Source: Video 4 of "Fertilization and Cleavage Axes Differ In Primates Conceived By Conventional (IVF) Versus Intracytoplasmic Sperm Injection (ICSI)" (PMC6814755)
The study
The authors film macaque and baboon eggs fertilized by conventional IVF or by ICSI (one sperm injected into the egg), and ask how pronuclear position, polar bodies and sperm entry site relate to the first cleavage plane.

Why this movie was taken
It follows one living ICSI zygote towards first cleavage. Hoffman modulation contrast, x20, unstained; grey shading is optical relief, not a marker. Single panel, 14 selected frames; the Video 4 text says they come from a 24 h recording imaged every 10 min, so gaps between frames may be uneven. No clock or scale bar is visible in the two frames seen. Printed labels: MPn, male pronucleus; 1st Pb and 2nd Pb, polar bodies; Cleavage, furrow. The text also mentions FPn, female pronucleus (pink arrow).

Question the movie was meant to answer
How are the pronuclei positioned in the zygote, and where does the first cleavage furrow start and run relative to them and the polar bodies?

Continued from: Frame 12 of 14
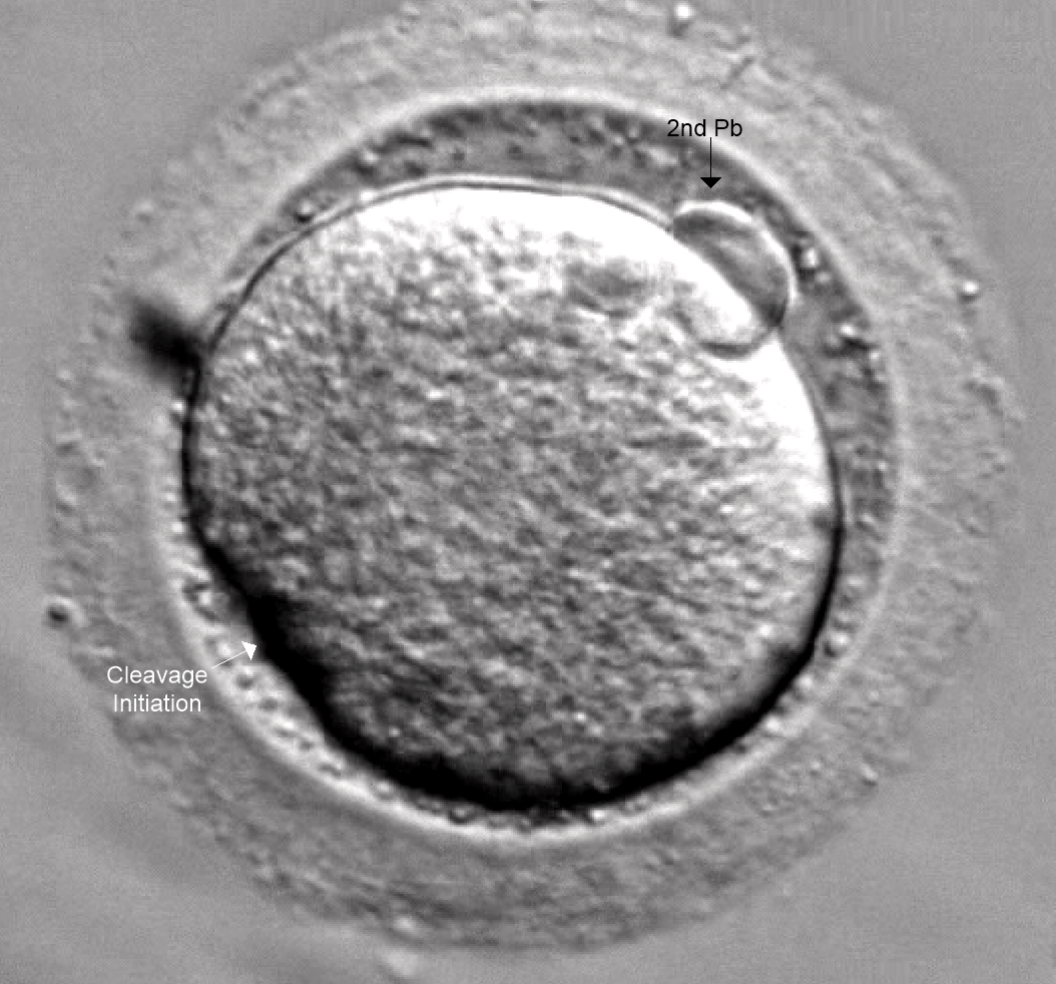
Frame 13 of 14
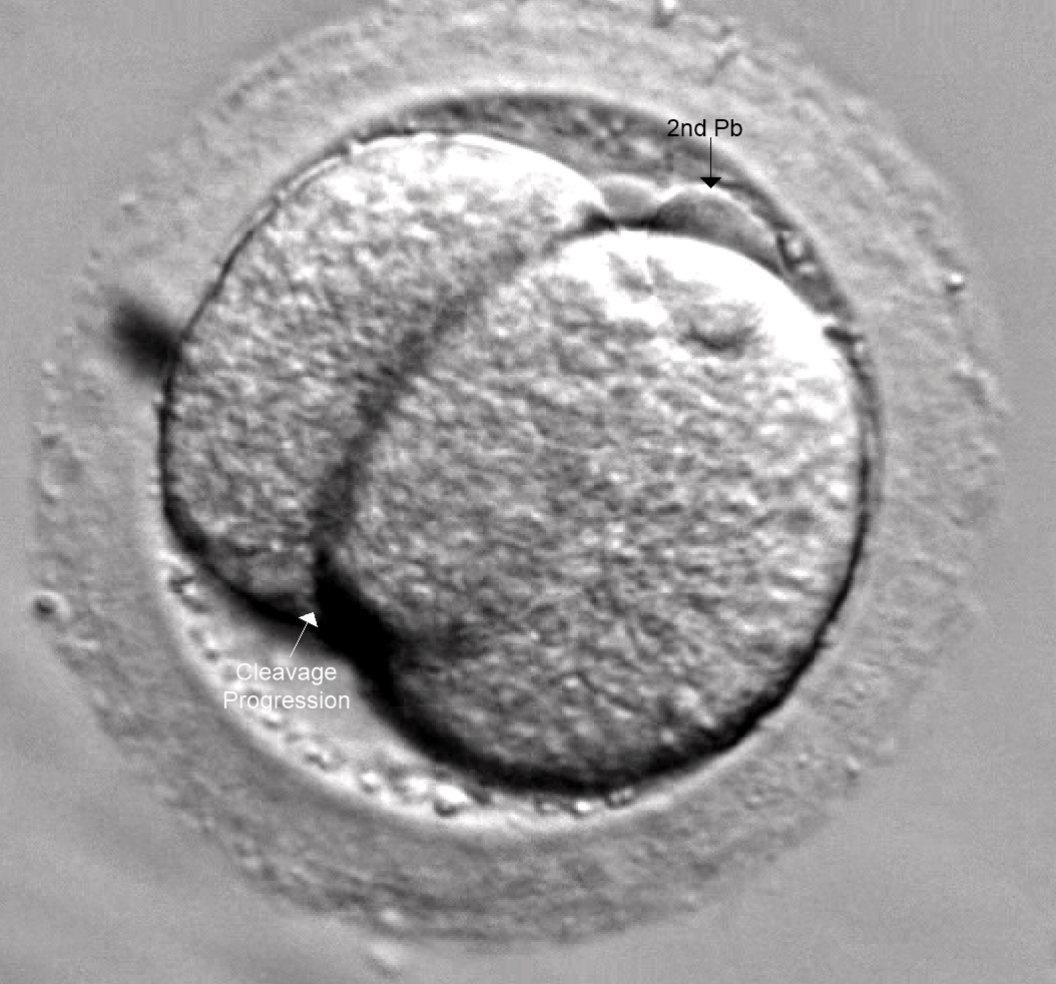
The zygote has carried the one-sided indentation through to a cleavage boundary spanning its visible face, so frame 12's dent was a true furrow. It runs from the pronuclear side to a sharp notch just beside the second polar body, roughly along the line joining the two. The plane therefore passes near the polar body but not through its centre, leaving it on the larger-looking blastomere.

Actomyosin constriction probably drew the cortex inward, while added membrane supplied the new surfaces. The starting side may have led, but the frame gap hides how the furrow advanced. Both daughters have rounded against the zona, and space has opened outside the initiation site. Their unequal appearance could reflect a tilted plane and overlap, and a remaining cytoplasmic bridge cannot be excluded.

A small second dome now bridges the notch beside the second polar body. It could be the first polar body, a displaced lobe of the second, or a cytoplasmic fragment. Neither daughter shows a convincing new nucleus.

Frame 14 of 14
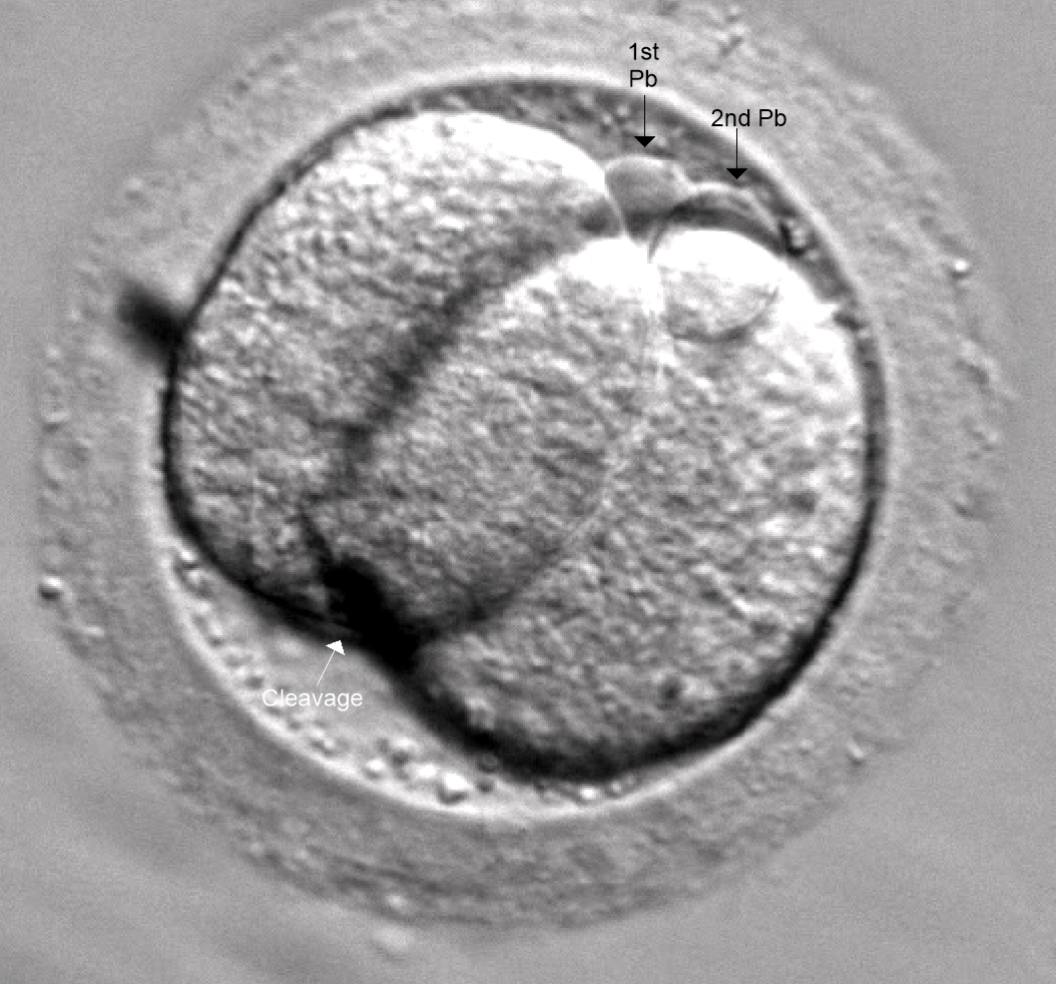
The zygote has become two nearly equal daughters that overlap along the line of sight. A fine curved edge now runs through the nearer-looking daughter from the polar-body cleft to the furrow's starting side, probably completing the other daughter's outline. The lens between the two boundaries is therefore overlap, not a third cell. Frame 13's size difference was largely this overlap of a tilted plane. Cytokinesis looks complete in outline, but a midbody bridge would not be resolved.

The small dome is now marked as the first polar body, wedged in the cleft beside the second. This weakens frame 5's idea that it pushed in the opposite cortex, unless it has moved. A round contour beneath the second polar body continues its outline, so it is probably its lower edge, not a daughter nucleus; no re-formed nuclei are evident.

In this zygote, cleavage began nearest the off-centre pronuclei and ran toward the polar bodies. One embryo cannot show which of these, if either, set the plane.

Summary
This rhesus zygote, made by ICSI, brings two parental genomes together, then divides within its zona. Without a clock, I can give times only as frames, selected from a 24 h recording starting 6.5 h after injection. By frame 2 the second polar body was clear, with the female pronucleus marked beneath it. By frame 4 she had crossed about half a cell diameter to the nearly stationary male beside the cortex, probably carried by dynein along sperm-aster microtubules. The cortex dented and recovered (frames 5–7). The pair turned and slid along the cortex, away from the second polar body, without centring (frames 7–9). Envelope breakdown was marked first in the female, then in both (frame 11). A one-sided furrow began (frame 12) and spanned the visible face (frame 13), leaving two overlapping, nearly equal daughters (frame 14). From other work, the anaphase spindle directs RhoA-driven actomyosin constriction; here the spindle, aster and motors were unseen.

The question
The movie answers this clearly for pronuclear position and furrow start, but only partly for the plane. The pronuclei met off-centre and stayed near the cortex, with the male nearer the surface and the female deeper (frames 4–9), which the authors call a radial orientation. The marked sites shifted inward by about a tenth of a cell diameter as the envelopes broke down, still about halfway between centre and surface (frame 11). The furrow began in the cortex on that side, about a quarter of a cell diameter from both marks and almost opposite the second polar body (frame 12); the authors' caption places it near the former male pronucleus. It then ran toward the polar bodies, ending in a cleft beside the second, where the first is also marked (frames 13–14). The authors call this cleavage meridional, meaning along the axis through the polar body region. The plane is tilted and seen in one focal view, so its three-dimensional angle is unresolved, and one embryo cannot show cause.

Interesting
1. The cortex on the side away from the pronuclei dented and recovered before mitosis (frames 5–7). This could be a transient actomyosin contraction or an outside push. Mouse zygotes show similar reversible distortions [PMC8713988]. The shape change is certain, the cause is not. Live actin and myosin reporters, with mild myosin inhibition, could separate these.

2. The female envelope was marked as broken down before the male's (frame 11), and the same order is marked in the paper's cynomolgus movie. This could reflect unequal chromatin maturation or local CDK1 activity. My confidence is moderate, because focus also affects visibility. Lamin and histone reporters imaged in z-stacks across many zygotes, comparing IVF with ICSI, would test it.

3. The second polar body seemed to alternate between sliver and dome: thin in frames 5 and 11, plump in frames 7 and 12. Its outer edge stayed almost fixed under the zona, and its full width, traced to the lower edge seen through the egg, barely changed from frame 10 to frame 12. The egg's own rim moved out over it and back, so the egg was probably changing shape while the polar body stayed put. That would keep it a usable landmark until cleavage. I am fairly confident in this single view. Membrane-labelled volume imaging would confirm it.

